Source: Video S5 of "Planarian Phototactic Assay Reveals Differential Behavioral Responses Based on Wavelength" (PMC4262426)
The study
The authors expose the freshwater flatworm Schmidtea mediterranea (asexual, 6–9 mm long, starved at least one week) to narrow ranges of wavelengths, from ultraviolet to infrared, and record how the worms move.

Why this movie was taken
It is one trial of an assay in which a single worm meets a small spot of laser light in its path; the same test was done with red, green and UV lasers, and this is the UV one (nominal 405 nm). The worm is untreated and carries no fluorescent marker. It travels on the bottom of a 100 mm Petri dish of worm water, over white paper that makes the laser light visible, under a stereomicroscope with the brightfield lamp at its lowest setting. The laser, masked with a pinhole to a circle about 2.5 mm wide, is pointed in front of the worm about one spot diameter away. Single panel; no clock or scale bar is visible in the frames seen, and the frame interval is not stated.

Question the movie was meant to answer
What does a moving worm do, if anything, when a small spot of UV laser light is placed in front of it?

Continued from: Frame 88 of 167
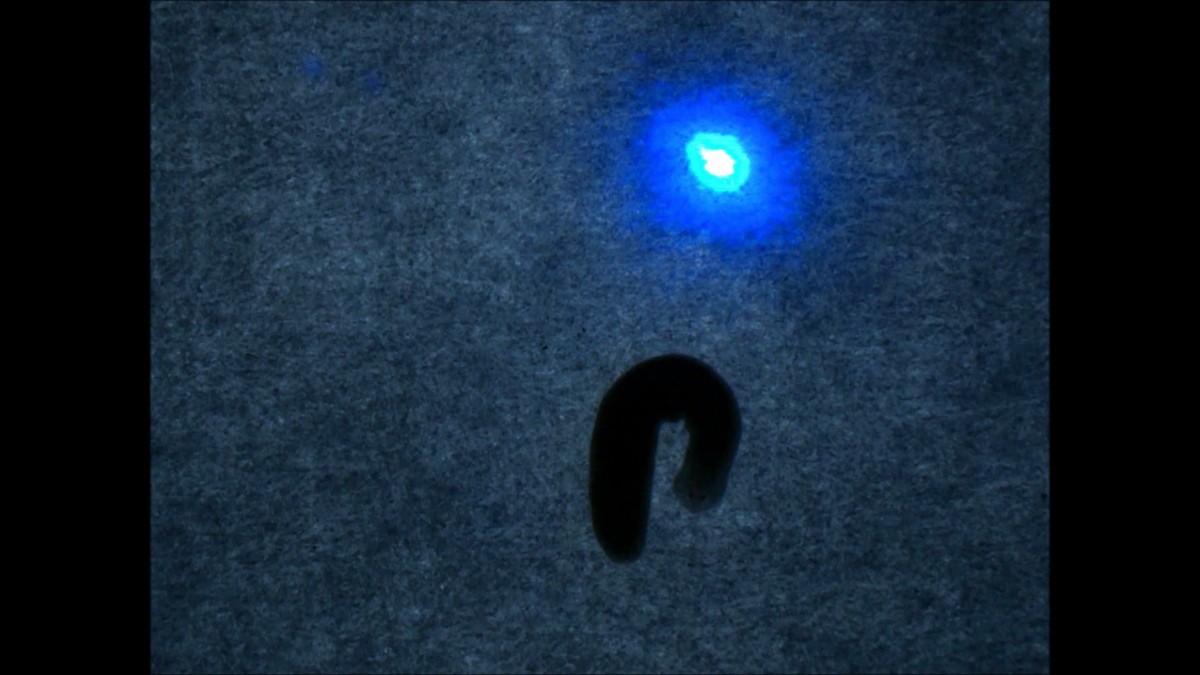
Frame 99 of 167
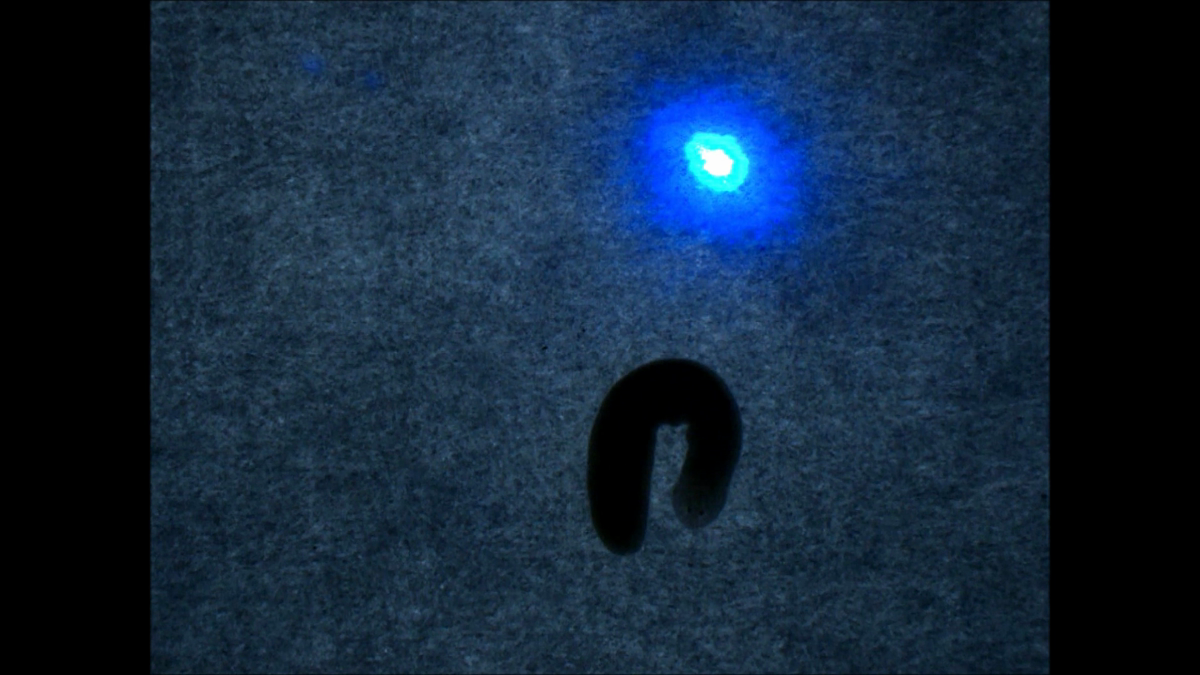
The worm keeps gliding out of its U-turn without a new stimulus: its head moves another 4% or so of body length away from the UV light while the spot stays essentially where it was. The tail follows by about 2%, more than in the previous step, and the top of the bend again draws back slightly. Length along the curve stays about constant, so the trunk is still being fed round the bend, probably by ventral cilia, with no whole-body shortening to suggest a muscular escape gait.

The concave right flank shows small folds at the bend, as expected where contracted longitudinal muscle compresses and buckles the body wall. The head holds roughly the same heading, so steering has largely settled and the remaining work is bringing the trunk round. Advance under a nearly fixed spot strengthens the case for a committed turn, although steady scattered UV on the bend could still sustain it. The advance comes in one step, so its speed remains unreadable.

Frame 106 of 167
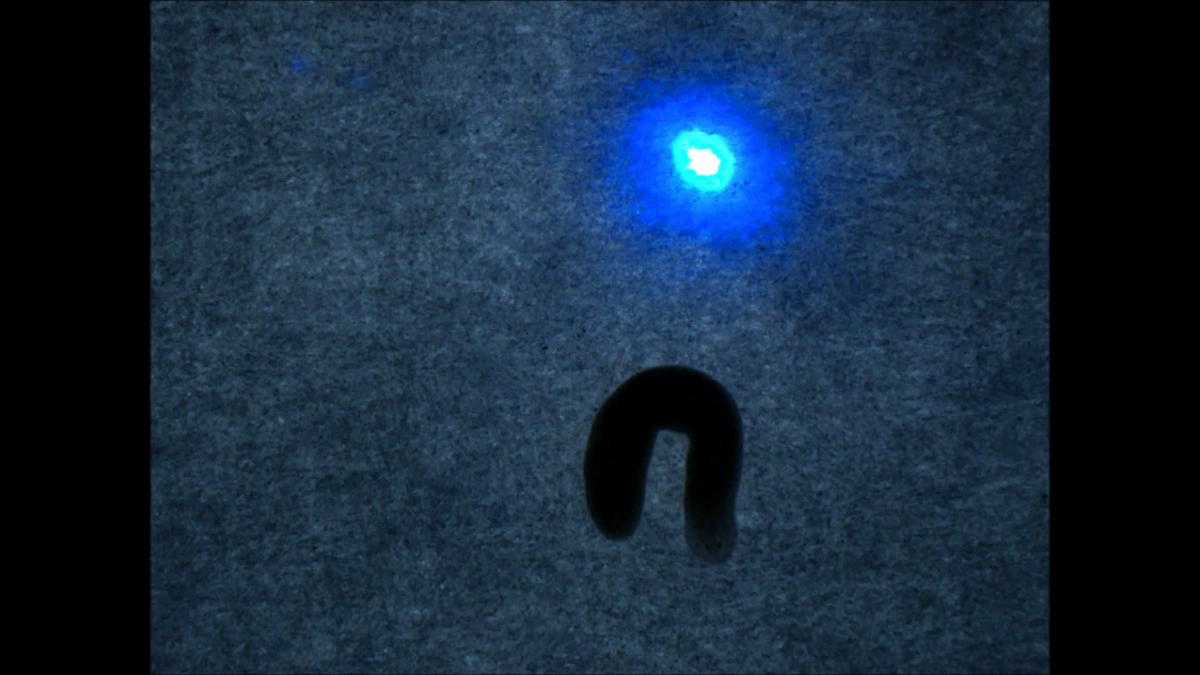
The worm moves from turning into departure: its head glides past the level of its own tail and is now the part of the body farthest from the UV light. The head gains about 10% of body length and the tail roughly 4%, while the top of the bend draws back a little. The trunk is therefore still being fed round the turn, probably by ventral cilia, with perhaps a slight lengthening and no escape-type shortening.

The front section straightens and swings slightly left, opening the gap between the two arms, and the folds on the concave right flank smooth out. Right-side longitudinal muscle is probably relaxing in front of the bend as the steering command fades, while the bend behind stays held. The two dots, probably the eye cups, remain visible, so the dorsal side likely still faces up.

The first of the two advances comes with the spot fixed, and the second with only a small sideways shift, so fresh re-aiming is not needed for continued retreat.

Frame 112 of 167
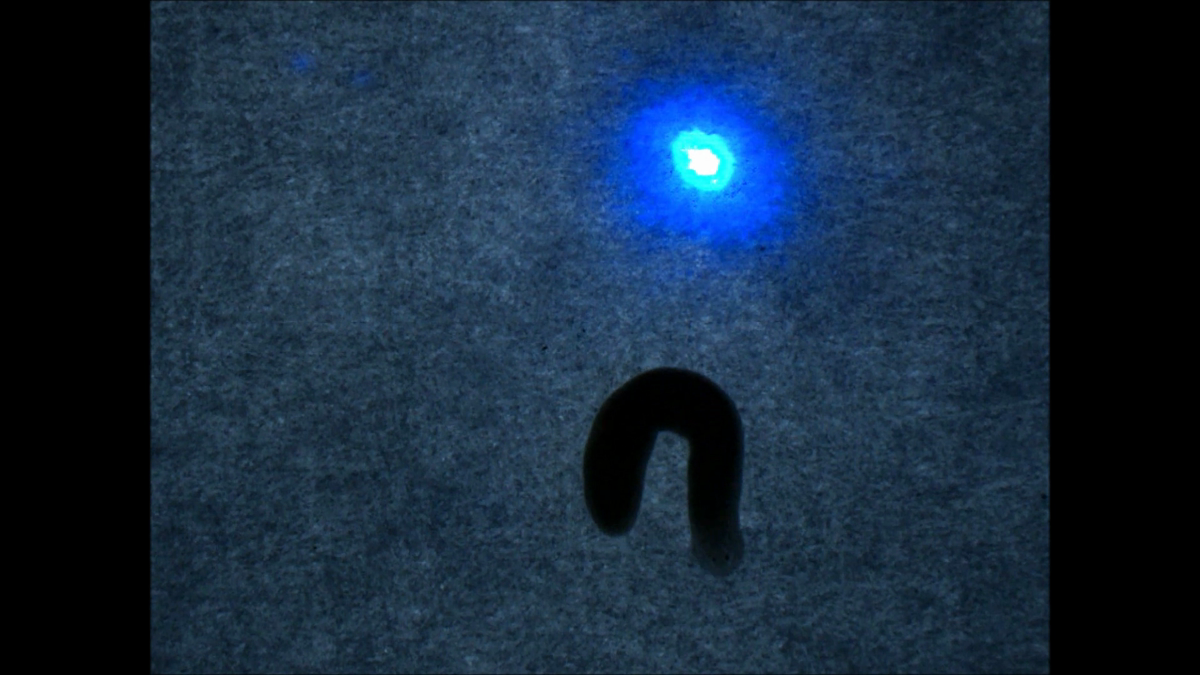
The worm keeps gliding away from the UV light, with no further re-aiming to drive it: its head gains about 4% of body length while the spot stays essentially fixed. The tail follows by only about 1%, and the top of the bend draws back very slightly. The trunk is therefore still passing round the turn, and the front is probably stretching a little, as relaxed longitudinal muscle would allow while ventral cilia supply thrust. Nothing resembles an escape-type contraction.

The head also shifts slightly to its left, continuing the earlier unbending and widening the space between it and the tail-side arm. Right-side longitudinal tone is probably still easing near the head, perhaps with mild left-side contraction, while the bend behind remains held. The head has not curved back toward the light, so this looks like straightening onto a departure course, although a small exploratory swing would look similar. The movement comes in one step, so its speed remains unreadable.

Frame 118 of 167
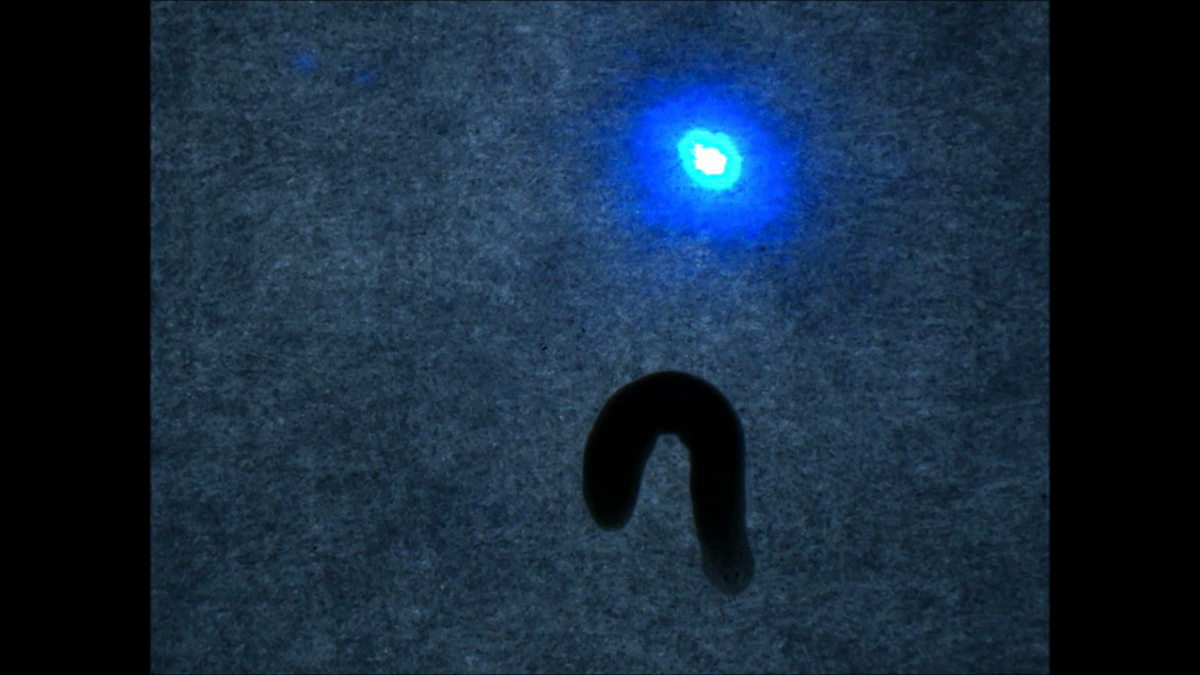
The worm keeps gliding away from the UV light and now actively steers its head to the left, rather than simply letting the right-hand bend relax. The front curves slightly past straight, making a shallow S with the still-held U-turn behind it. Relaxation of right-side longitudinal muscle alone would tend only to straighten it, so mild left-side contraction near the neck is now more likely. The worm could be correcting course after the overturn, or sampling the surroundings with its head.

The head gains about 5% of body length while the tail follows by only 1–2% and the bend draws back slightly. The front is therefore probably stretching as ventral cilia pull the trunk round, and the region just behind the head does look slimmer. The two eye dots remain visible in the broad head, so the dorsal side still faces up. The spot shifts only slightly, not closer, so the departure again needs no stronger stimulus.

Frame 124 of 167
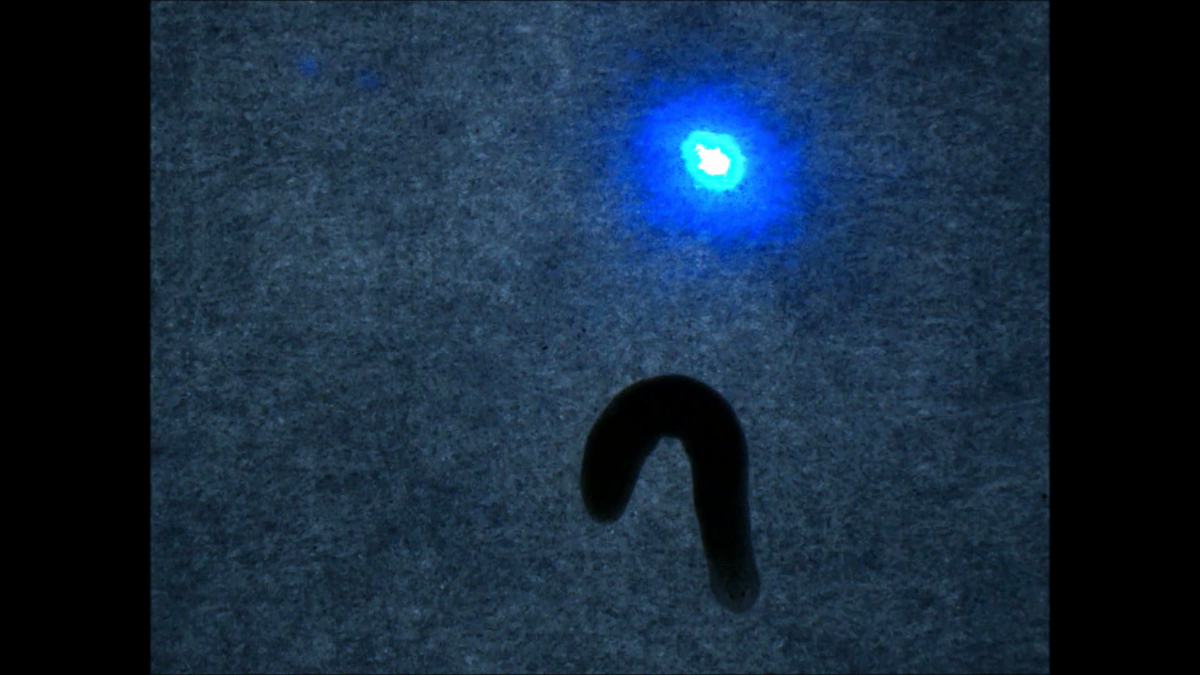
The worm keeps gliding away from the UV light as its hairpin begins to open. The head advances by about 5% of body length and the tail by about 2%, while the top of the bend draws back slightly. The trunk is therefore still being fed round the turn, probably by ventral cilia, with a little stretching and no muscular recoil. The tail also swings slightly outward, so the two arms diverge at both ends. Right-side longitudinal tone, until now easing mainly near the head, may be relaxing in the bend itself, though the tail swing could be passive.

The front holds its slight leftward slant, and the head is a little narrower and better aligned with the neck. The latest steering thus looks like a maintained course correction, though a slow scan remains possible. The eye dots stay visible, and the spot hardly moves, so departure continues without stronger stimulation. The single-step advance gives no speed.

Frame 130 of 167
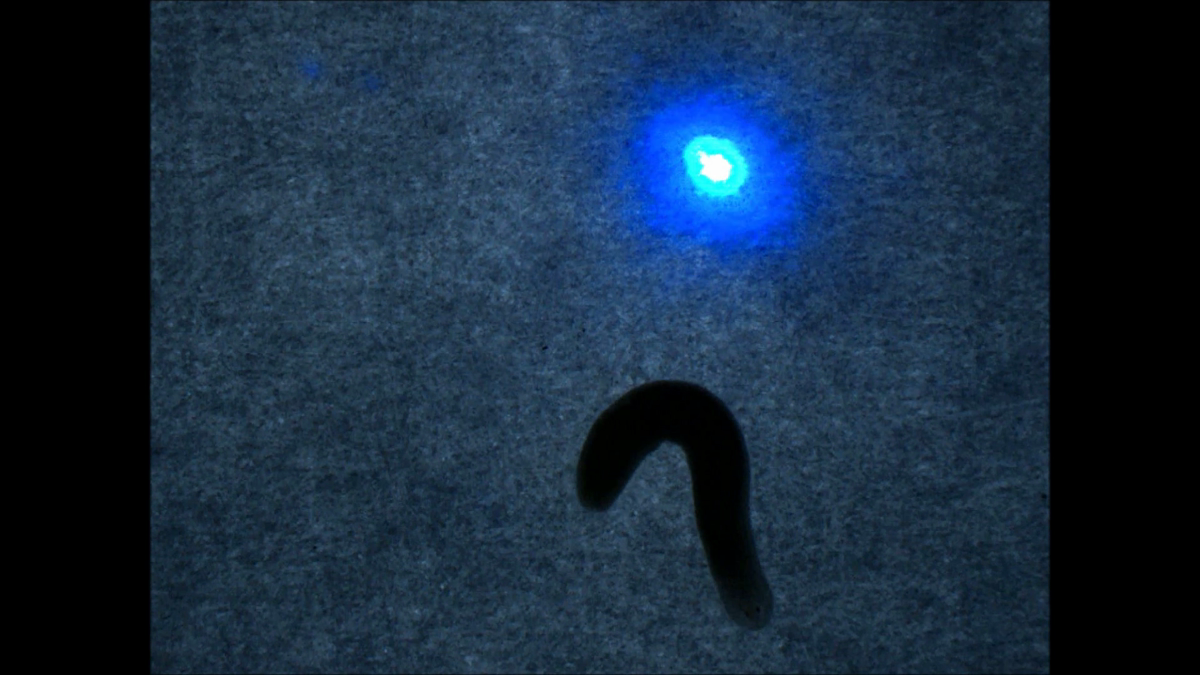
The worm continues to leave the UV light while its hairpin opens further. The tail arm swings outward for a second time, so the inner angle of the bend widens, and the tail moves sideways as well as forward rather than simply retracing the body's path. This strengthens the earlier suggestion that right-side longitudinal tone is easing in the bend itself, although stiffness of the body or the pull from in front could also help unfold it.

The head advances by about 6% of body length and bears farther left, deepening the shallow S. Mild left-side contraction behind the head is probably still steering it, and the continued drift fits a course correction better than a brief scan. The tail moves about 5%, partly sideways, with no shortening, so ventral cilia remain the likely drive. Both eye dots stay clear, so the head keeps its dorsal side up as it steers.

The spot shifts slightly toward the worm, but the bend draws back about as far, so exposure probably changes little.

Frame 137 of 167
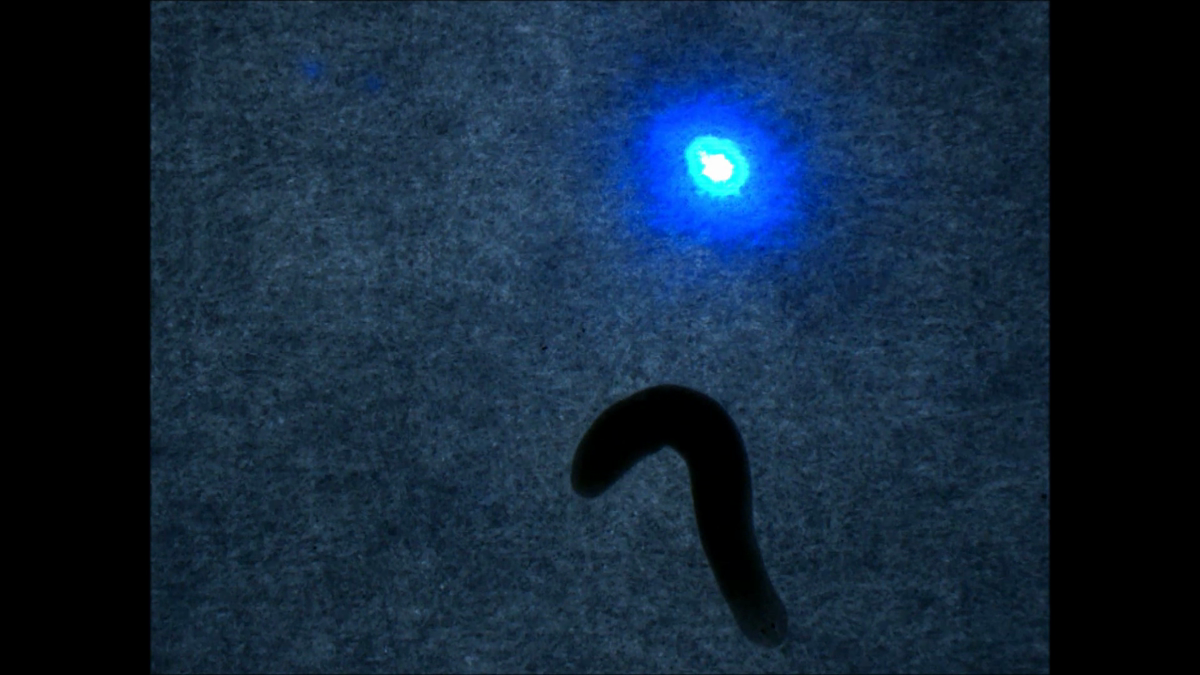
The worm continues its departure by drawing its last rear portion toward the bend, and the hairpin opens for a third time. The head gains about 6% of body length on its leftward course. The tail moves about as far, partly by swinging outward, whereas it lagged well behind in several earlier steps, so there is little further stretching. Ventral cilia therefore probably remain the drive, with no muscular shortening.

The tail arm is now shorter and slants more outward, while the inner bend widens and looks smoother. This fits right-side longitudinal muscle continuing to relax in the bend, helped perhaps by the pull from the front. The neck keeps its opposite curve, so mild left-side tone probably persists and a brief scan becomes still less likely.

Both eye dots remain visible. The UV spot barely moves while the bend draws back, so departure continues without added stimulation.

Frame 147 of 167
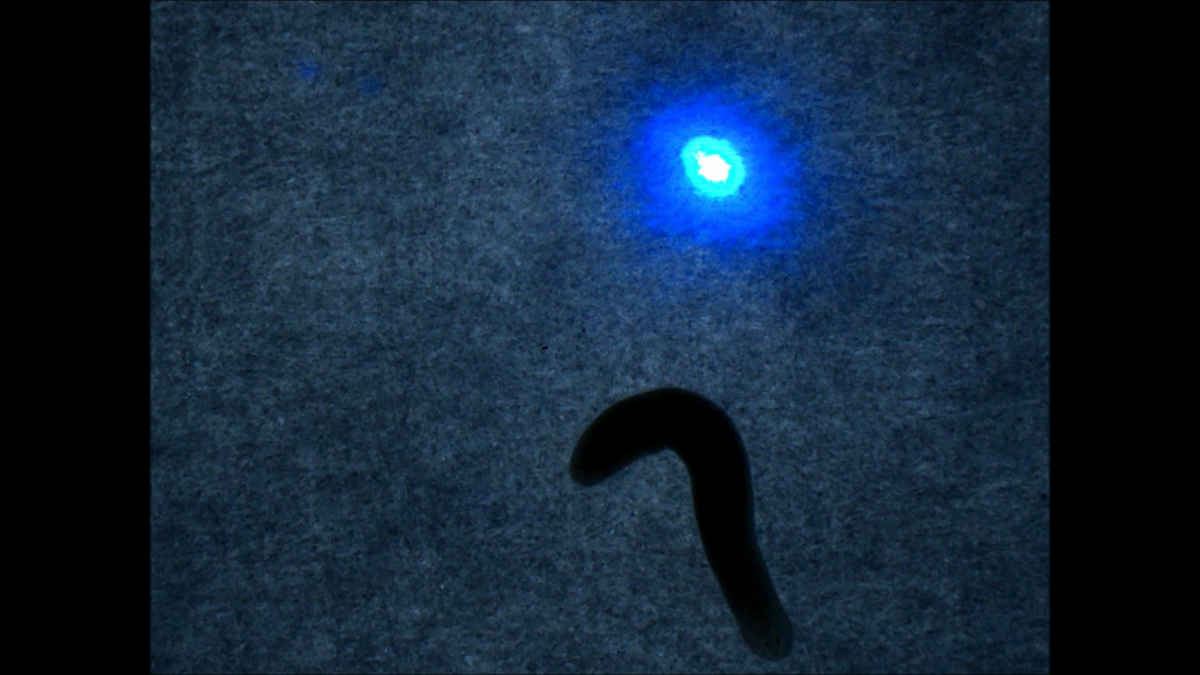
The worm keeps gliding away from the UV light while its hairpin relaxes toward a broad arch. The head gains about 4% of body length along the line its trunk already follows, so the leftward course is held rather than sharpened. That fits steady mild left-side muscle tone behind the head and again argues against a passing scan.

The tail follows by roughly 3% and swings slightly outward again, leaving the rear arm shorter and flatter. Right-side longitudinal muscle is therefore probably still easing in the bend, with ventral cilia drawing the rear forward and no whole-body shortening. The body has by now regained nearly all the length it lost in the turn, as expected if the longitudinal contraction of the reversal has relaxed.

Both eye dots stay visible in the upward-facing head, and the steady course suggests no new response. The spot shifts only slightly sideways as the bend draws back a little, so continued departure still needs no closer stimulus.

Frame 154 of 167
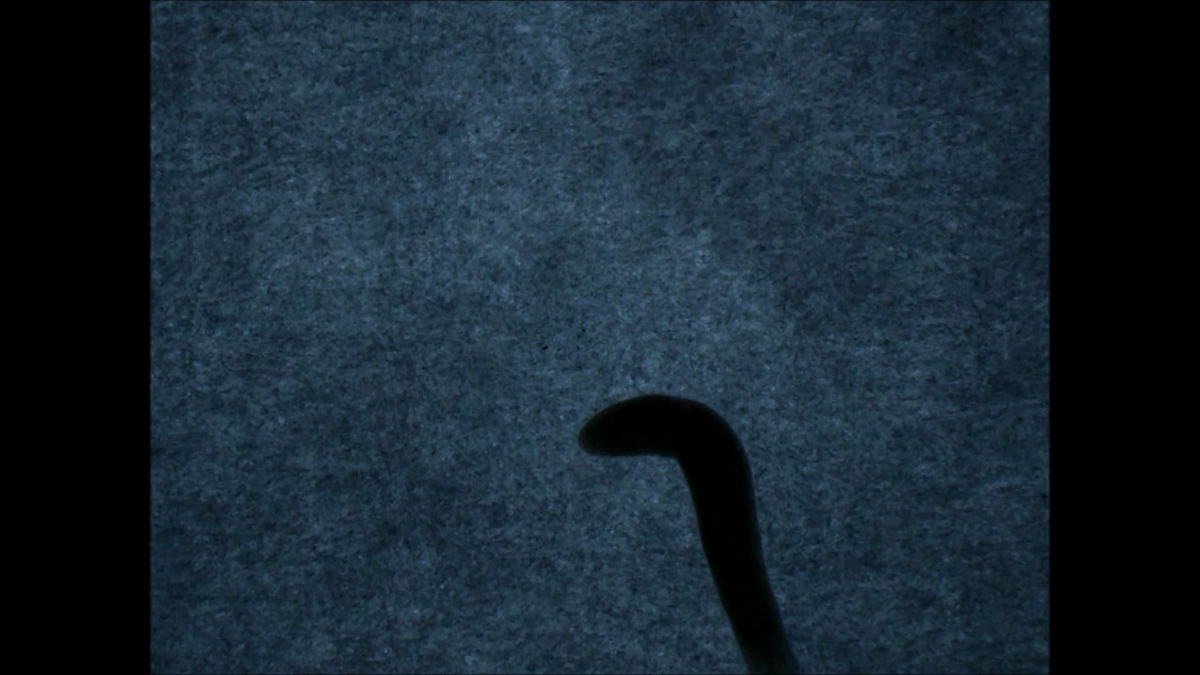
The worm keeps gliding away along its established course, and its head leaves the field while the rear unfolds further. The U-turn has now become roughly a right angle. The tail moves only slightly toward the bend but swings outward by more, so the rear arm lies almost across the trunk instead of retracing its path. Right-side longitudinal muscle in the bend is therefore probably still relaxing, with body stiffness and the pull of the cilia-driven front helping to straighten it. With the head out of view, stretching and fine steering can no longer be judged.

The rear swings slightly toward the light's side, so it shows no withdrawal of its own and seems to follow the front.

The first advance comes with the spot moved slightly farther away. In the second the UV light disappears altogether, and the worm shows no immediate reversal or recoil. One step after light-off is too little to show whether departure persists without stimulation, but it fits a committed course.

